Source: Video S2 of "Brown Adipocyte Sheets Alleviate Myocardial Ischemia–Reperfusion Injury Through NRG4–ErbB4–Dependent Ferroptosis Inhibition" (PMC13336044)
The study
The authors grow brown fat cells as sheets on a biodegradable fiber scaffold, place them on rat hearts after ischemia–reperfusion, and test medium conditioned by the sheets on cultured human cells exposed to low oxygen and then normal oxygen (hypoxia/reoxygenation, H/R).

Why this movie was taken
It is one of three bright-field movies of cardiomyocyte beating: control (S1), H/R (S2, this one, labelled "H/R") and H/R plus sheet-conditioned medium (S3). The cells are cardiomyocytes derived from human induced pluripotent stem cells. H/R means 12 h at 1% oxygen in serum-free, low-glucose medium, then 12 h of reoxygenation in regular medium with serum; no conditioned medium in this group. Single panel, no fluorescent marker; contrast comes from transmitted light only. Movies of this kind were analysed with the ImageJ plugin MUSCLEMOTION. Scale bar 100 µm. The frame interval and real duration are not stated, and no clock is printed.

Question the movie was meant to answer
What is the beating of cardiomyocytes like after H/R without conditioned medium (rate, amplitude, speed of contraction and relaxation)?

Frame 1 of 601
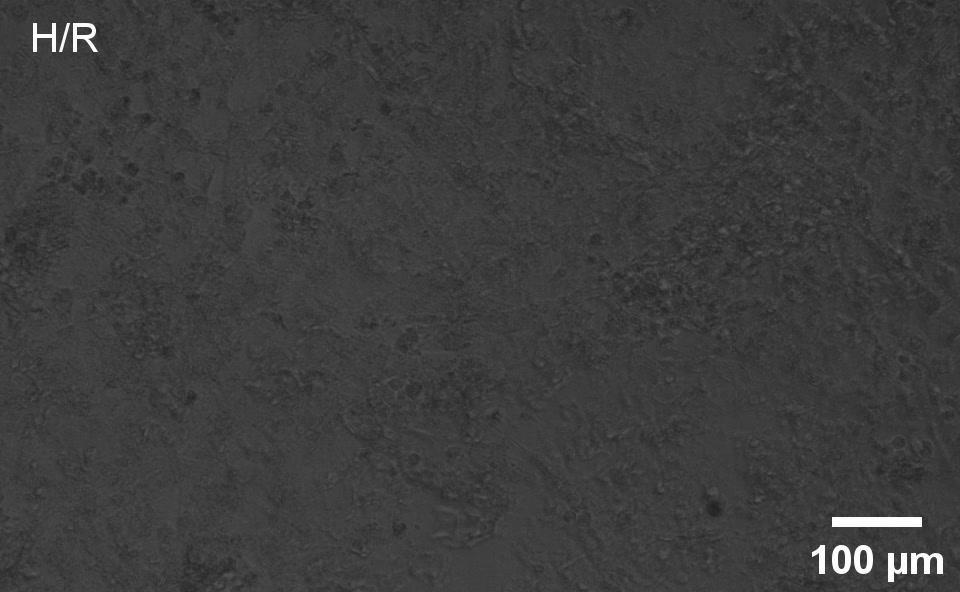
These human iPSC-derived cardiomyocytes form a mostly continuous, uneven layer: dense granular patches and elongated strands, several cells wide, run between flatter, smoother areas that may be thinly spread cells or sparse ground. Such cells normally beat on their own. Spontaneous depolarisation opens L-type calcium channels, the entering calcium releases more from the sarcoplasmic reticulum through ryanodine receptors, and myosin pulls on actin until SERCA and the sodium–calcium exchanger clear the calcium. Gap junctions carry the excitation between neighbours, so a connected layer can contract together.

These cells have had 12 h of low oxygen and low glucose, then 12 h of reoxygenation. In other cardiomyocyte work, this depletes ATP, then brings a burst of mitochondrial oxygen radicals and calcium overload, which can weaken contraction, slow relaxation or disturb rhythm. The movie tests how much beating remains without conditioned medium.

Small, dark, rounded bodies cluster beside the dense patches and lie scattered elsewhere; they are probably injured or dead cells. The study's control movie shows hardly any in its field, which fits injury, although one field per group and a different image contrast leave this open. Much of the layer is still attached. Unlabelled transmitted light shows neither calcium nor viability, and one still cannot show whether the cells are contracted, relaxed or quiescent.

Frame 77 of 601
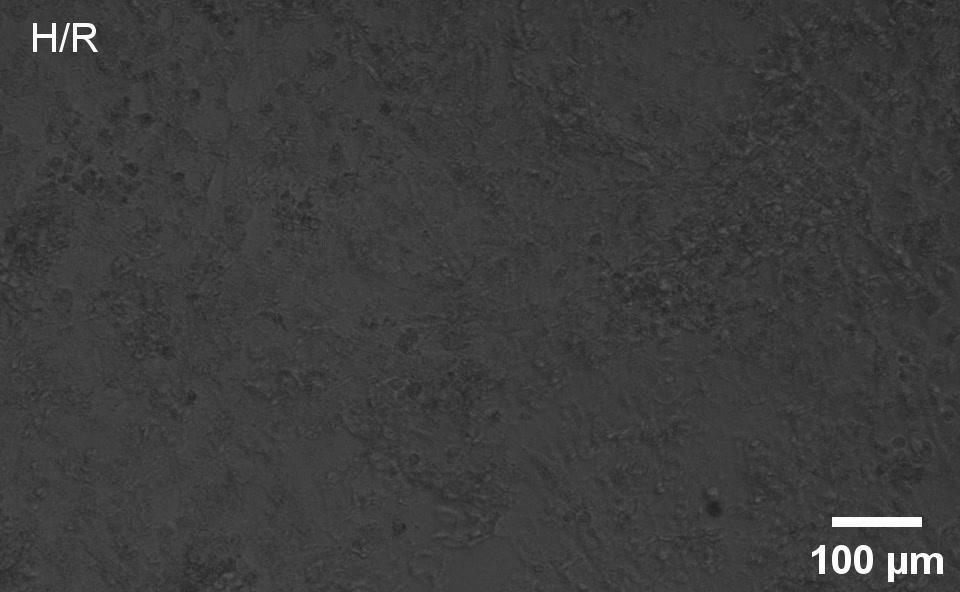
The cardiomyocytes in the flatter middle of the layer beat once. From about frame 23 they draw inward toward a common point, reach full shortening near frame 41 to 43 and are back at rest by about frame 60. The movement is small, about 2 µm at most, and the tissue at the focus shrinks by roughly 4% in area, as cross-bridge shortening would produce. The large dense patch beside them is pulled toward the focus by about half a micrometre without clearly shortening itself, so it is probably dragged. The cells on the opposite side, with their cluster of dark rounded bodies, do not measurably move.

A second group, on the far side of the dense patch at the margin of the field, starts a few frames later and peaks near frame 45 to 47, pulling toward a point at or beyond the margin. The short delay could be excitation arriving from the centre, or coincidence between two pacemakers; one pair of beats cannot tell.

H/R has therefore not abolished firing, calcium release or cross-bridge cycling in these cells. By frame 77 both groups are at rest.

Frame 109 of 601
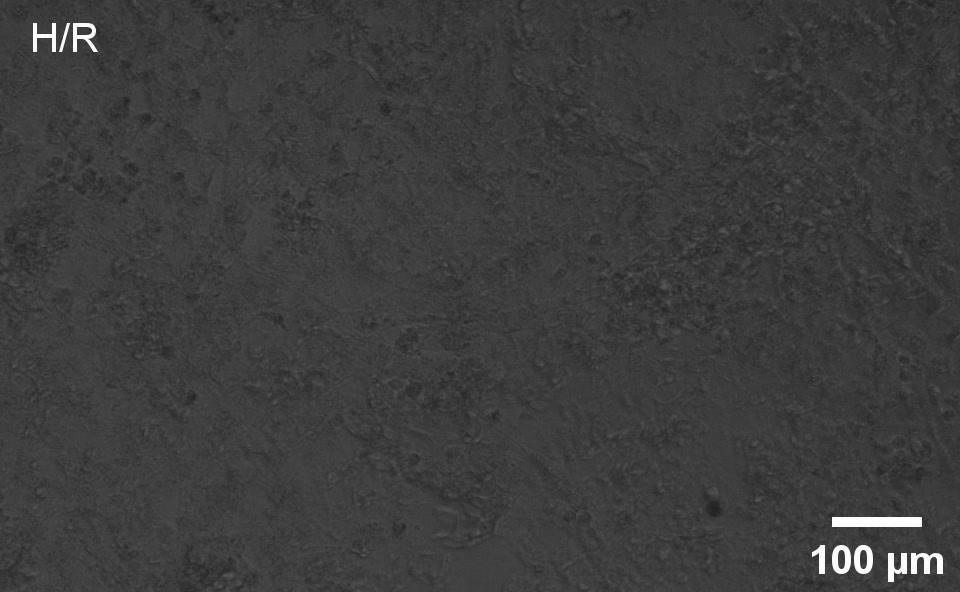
The cardiomyocytes rest. Between frames 77 and 109 neither the central group nor the group at the margin draws inward, and both hold the positions they had before their first beat. This is a true pause in mechanical activity, because both groups shortened and recoiled clearly in the previous stretch.

During such a pause SERCA and the sodium–calcium exchanger would have lowered calcium enough for cross-bridges to detach, and pacemaking currents would be bringing the membrane slowly back toward threshold; neither is visible in transmitted light. The complete return to the starting position argues against residual tension building up after the beat, the contracture that calcium overload or ATP loss can produce in other cardiomyocyte preparations.

A rest between beats is normal for these cells, so the pause is not in itself a sign of injury.

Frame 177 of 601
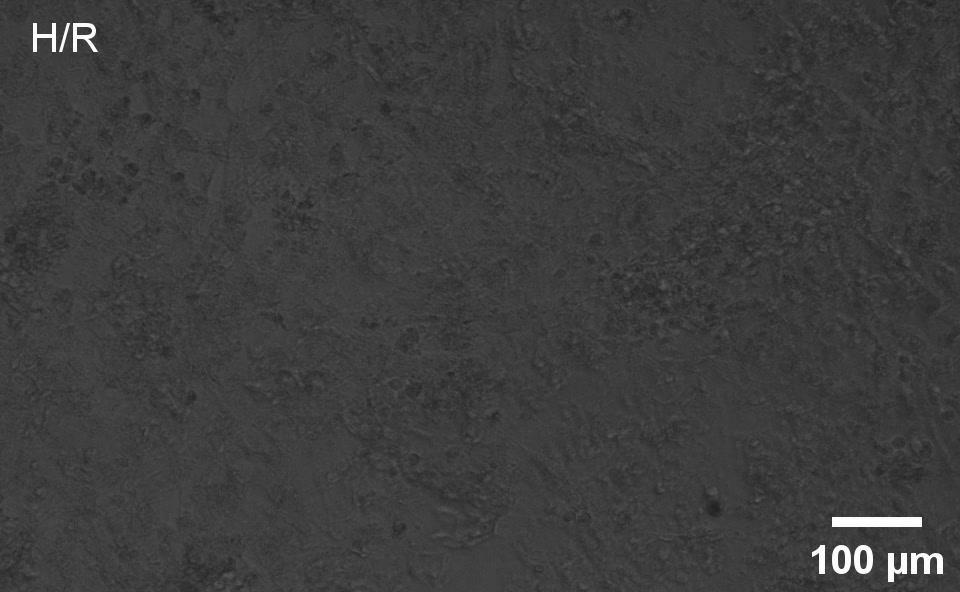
The two beating groups now fire separately. The cardiomyocytes at the margin begin to shorten at about frame 120, peak near frame 139 to 141 and relax by about frame 163, while the central group stays at rest throughout. Only at about frame 167 do the central cells start their own second contraction, and by frame 177 they have reached about four fifths of their full shortening.

Their near-coincidence in the first beat was therefore chance, or a conduction that no longer happens. Excitation at the margin did not cross the dense patch to recruit the centre, so the two groups probably follow different pacemakers. In this study's control movie the moving cells across the whole field share one rhythm, as gap-junction coupling should give. After ischaemia and reperfusion of the heart, connexin43 is redistributed away from working junctions [PMC7563275]; dead or non-contracting cells in the dense patch, or a gap present from plating, could isolate the groups equally well.

The cluster of dark bodies on the opposite side stays still through both beats.

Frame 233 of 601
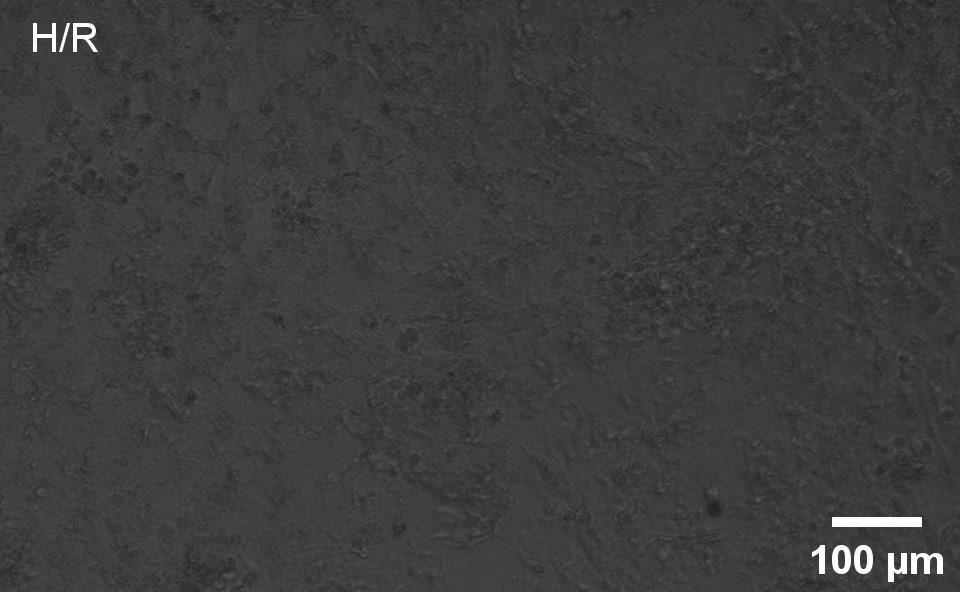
The central cardiomyocytes complete their second beat: they reach full shortening near frame 185 to 187 and relax by about frame 205. Its size matches the first, about 2 µm at the focus, and the cells return to the same resting position. Shortening and relaxation run at about the same peak speed, near 0.13 µm per frame, so calcium removal and cross-bridge detachment keep pace with activation; a slow, incomplete relaxation, as calcium overload might cause, is not seen here.

The margin group does not contract with that beat. It starts its own third contraction at about frame 221 and is almost fully shortened by frame 233, about 101 frames after its previous one began. The centre waited about 145 frames between its first two beats. The two groups thus keep different intervals as well as different phases, which strengthens the case for failed spread of excitation between them.

No growing shortening at rest appears, so an advancing contracture remains unlikely.

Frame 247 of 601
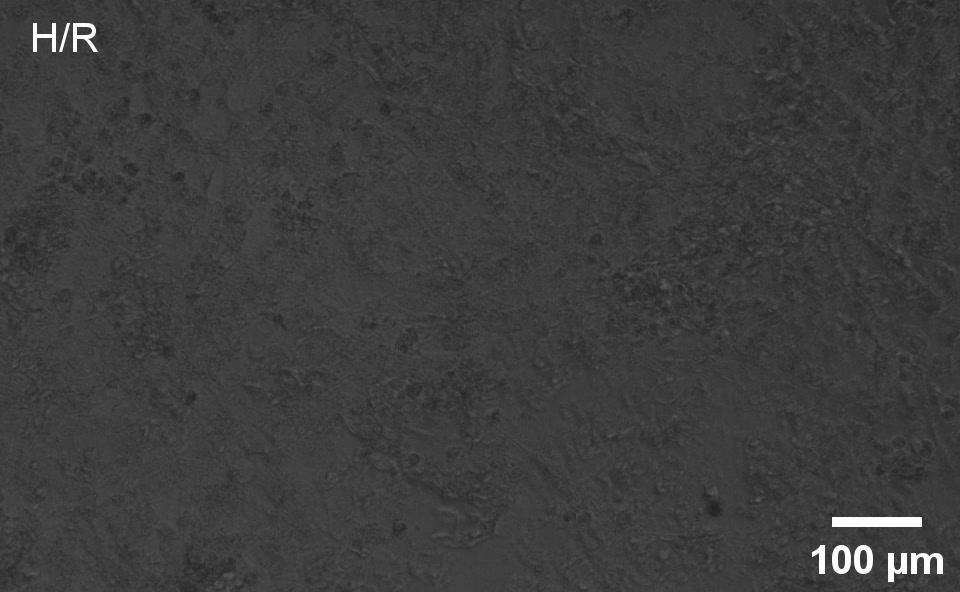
The cardiomyocytes at the margin pass their third peak of shortening near frame 239 to 241 and begin to lengthen again by frame 247, when about nine tenths of the shortening remains. The central group and the large area on its other side, with the dark bodies, stay at rest over the same frames.

A calcium transient has therefore probably turned over in one part of the layer while the other remained relaxed. The cells between the groups show only a slight, graded pull toward the margin. Passive drag through cell attachments would look like this; a conducted action potential should instead make them shorten themselves.

The stretch is brief and covers only the top of one beat, so it says little about rate. It does show that a quiet centre cannot be taken as a quiet culture.

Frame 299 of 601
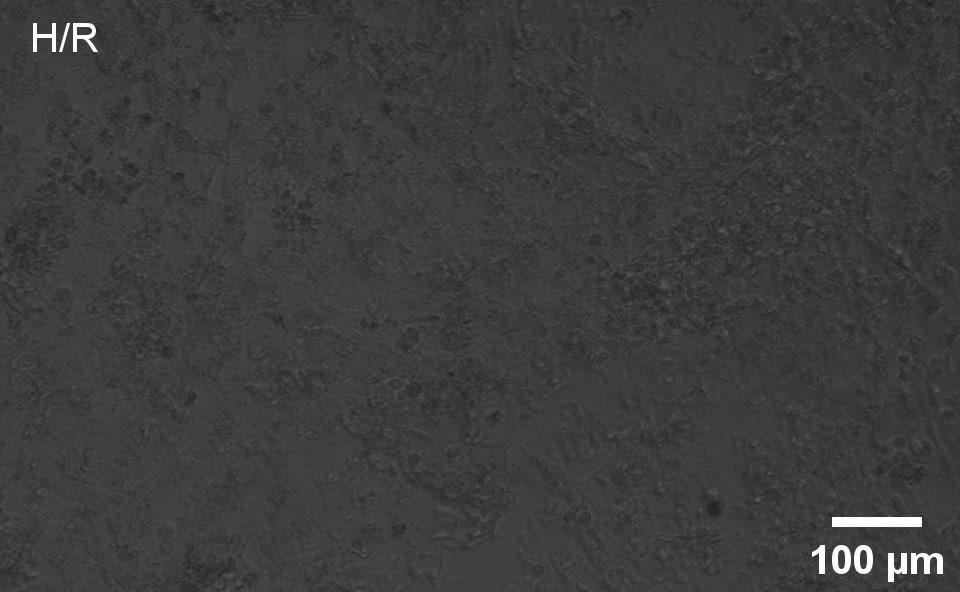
The margin group finishes relaxing by about frame 265, and for some 25 frames no part of the layer contracts. The central cardiomyocytes then fire a third time: they begin to shorten at about frame 290 and by frame 299 have covered about three quarters of their full movement.

The centre's second and third beats start about 122 frames apart, against 145 for the first pair, so its pacemaking is uneven. The upstroke is nevertheless as fast as before, near 0.13 to 0.14 µm per frame. A shorter rest has not visibly weakened activation, which suggests that the sarcoplasmic reticulum has refilled enough to release calcium again, although calcium itself is not seen.

The margin cells do not shorten with the centre, so the two groups remain uncoupled. Irregular intervals could come from an unstable pacemaker or from occasional block near it after H/R; movement alone cannot separate them.

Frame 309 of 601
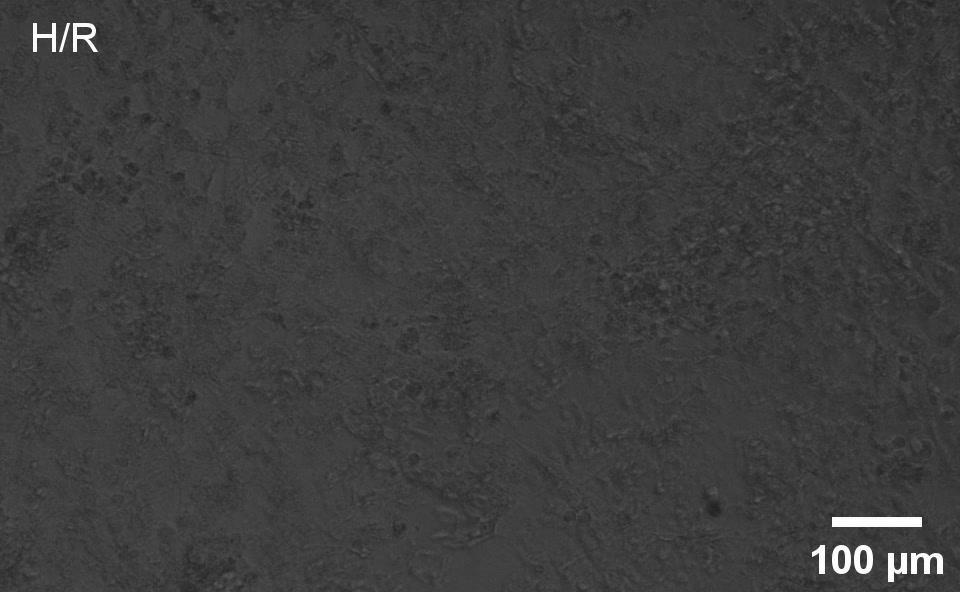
The central cardiomyocytes complete their third contraction, moving from about three quarters of full shortening at frame 299 to the peak at frame 309. The movement slows as it nears the peak, as expected when cross-bridge force balances the elastic pull of the surrounding cells and substrate. The flanks of the focus and the near side of the dense patch are drawn toward it, less and less with distance.

The peak displacement is again about 2 µm, so the third beat is as large as the first two despite the shorter wait before it. The beating cells thus repeat a small but consistent contraction.

The margin group shows no shortening of its own, and the cells and dark bodies on the opposite side do not follow. Local force is therefore present, but only a restricted region uses it.

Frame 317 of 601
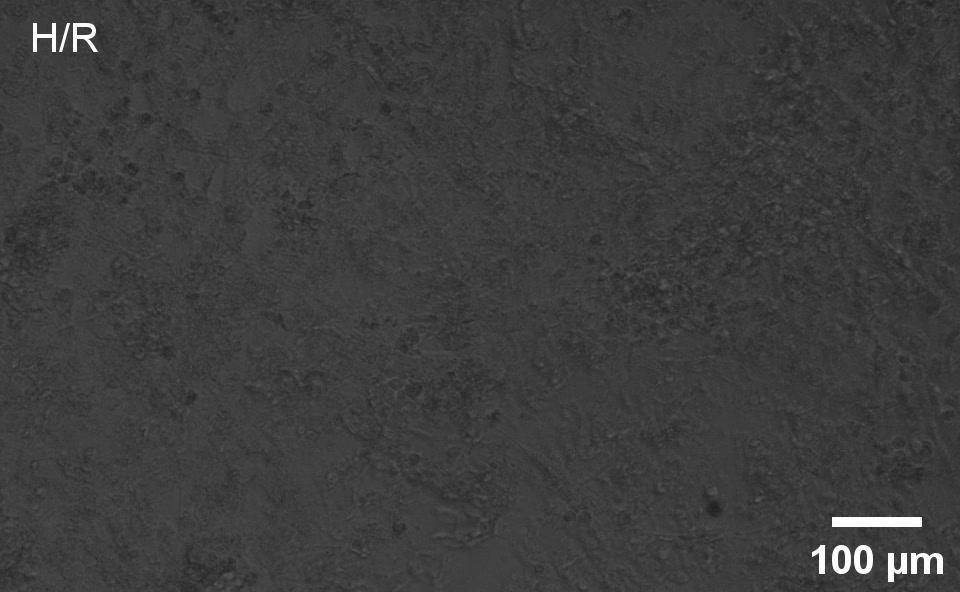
The central cardiomyocytes relax. Between frames 309 and 317 the focus gives back about two fifths of its shortening, and the attached dense patch recoils with it. Elastic recoil can lengthen the cells once calcium falls and cross-bridges detach; SERCA and the sodium–calcium exchanger would do the calcium removal, but only the mechanical result is seen.

The lengthening starts within a few frames of the peak, so the cells do not linger in contraction. Delayed relaxation would have been one sign of calcium overload after reoxygenation, and this beat does not show it.

From about frame 315 the margin group begins to shorten while the centre is still relaxing. One group enters contraction as the other leaves it, a further sign that no shared excitation times them.

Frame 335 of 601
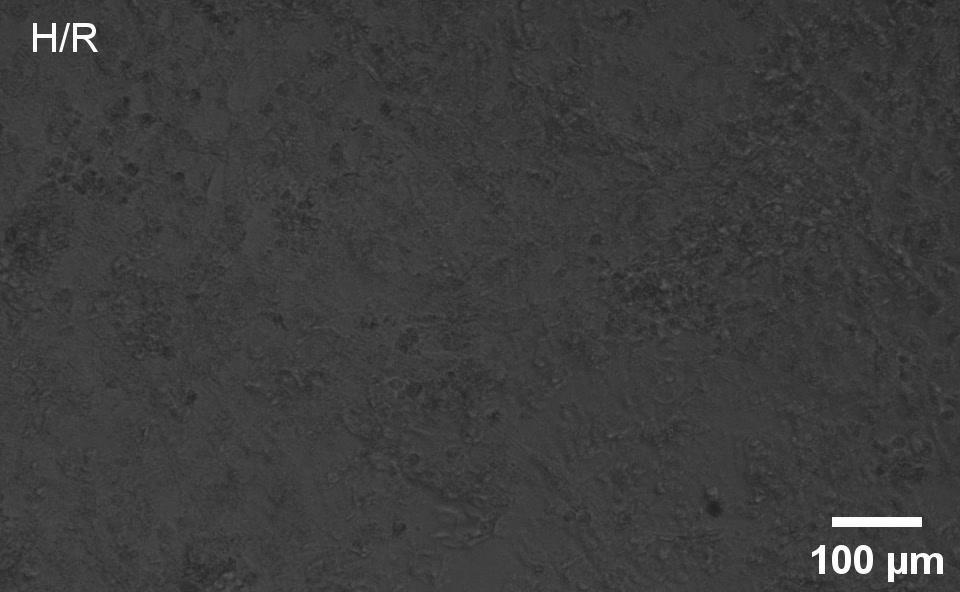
The two groups act in opposite directions. The central cardiomyocytes finish relaxing by about frame 327, whereas those at the margin shorten to their fourth peak at frame 331 to 333. The centre regains its earlier resting position while the margin cells are most contracted.

The margin beats so far began about 30, 52 and 24 frames after the nearest preceding central beat, or with no central beat in between. A fixed conduction delay would hold that lag constant. Two independent pacemakers, running faster at the margin and slower in the centre, explain the drift better. A patch of cells that neither conducts nor shortens between them would leave each group to its own rhythm.

In other hiPSC-derived cardiomyocytes, beating frequency recovered after hypoxia and reoxygenation while spread of the field potential stayed slower than before [PMC9792238]; failed coupling would be a more extreme form of such a defect. The movie shows the mismatch in movement, but cannot say whether H/R caused it.

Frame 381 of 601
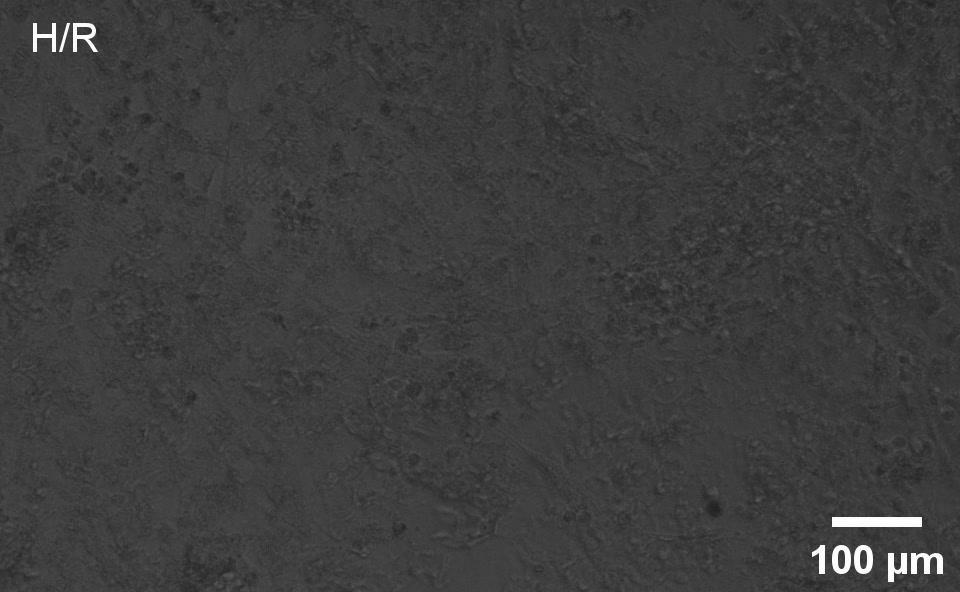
The margin group relaxes, mostly by frame 355, and the cardiomyocytes then rest throughout the visible layer up to frame 381. The centre has been relaxed since about frame 327. Both groups lie close to the positions they held before their last beats, so the quiet is a pause rather than a sustained contracture.

This silence falls between two rhythms that both happen to be in their resting phase. A long diastole in the centre would require slow depolarisation toward threshold, but whether its cells are slower pacemakers or miss some triggers cannot be read from movement.

The cells keep their attachments, and no fresh cell loss is visible. The dark bodies on the side away from the dense patch have stayed still through every beat, so the cells beneath them are probably not contracting.

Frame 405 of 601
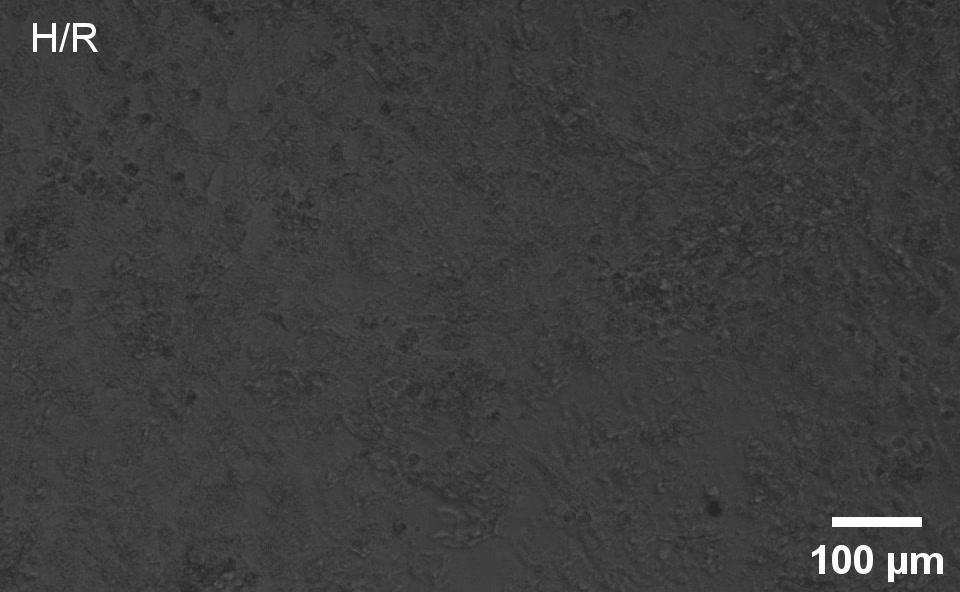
The central cardiomyocytes stay relaxed, and no part of the layer contracts until about frame 403, when the group at the margin starts its fifth beat. By frame 405 it has made only about a fifth of its movement, roughly 0.3 µm.

The margin group fires again after about 90 frames, while the centre has now waited more than 110 frames since its last beat began. The faster group would normally capture the slower one in a well-coupled layer, because its action potentials would reach the other cells before they fired on their own. That it does not do so supports a break in conduction, rather than only a weak pacemaker in the centre.

The cells on the side away from the dense patch remain still. They could be uncoupled, unable to generate force, or not cardiomyocytes at all.

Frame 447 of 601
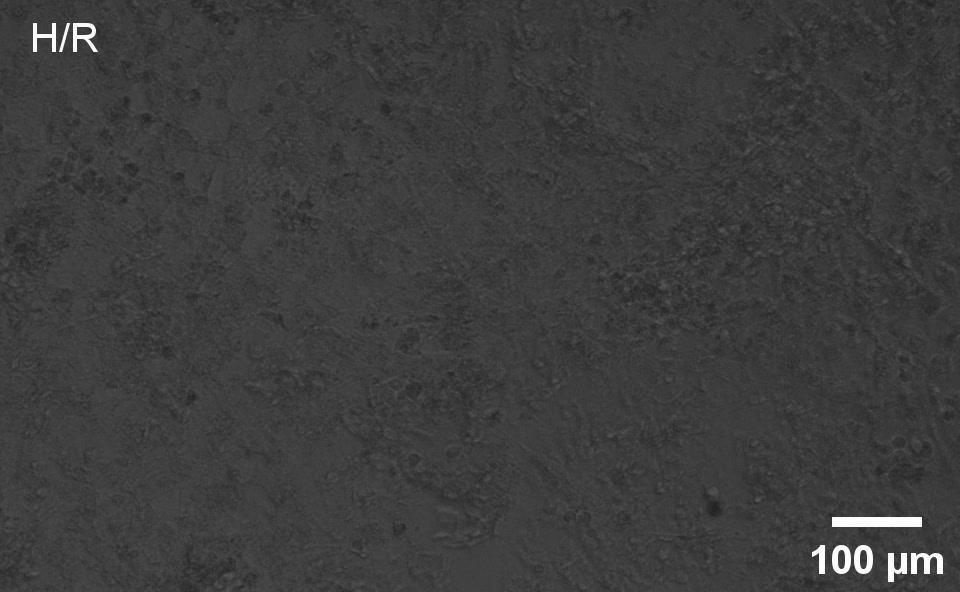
Both groups beat, one after the other. The cardiomyocytes at the margin peak at about frame 417 to 421 and relax by frame 440. The central group begins its fourth contraction at about frame 431, before the margin has finished, and by frame 447 it is almost fully shortened. The altered texture in the middle of the layer at that moment is this contraction: the cells are drawn toward the focus by about 2 µm and pull the near side of the dense patch with them.

The centre starts this beat about 142 frames after the previous one, close to its first interval and longer than the one between. The contraction is as large as earlier ones, so the irregular timing comes without loss of strength.

Shortening remains confined to the middle of the layer and the margin. The tissue between is pulled first one way, then the other, as passive cells tethered to two independent engines would be.

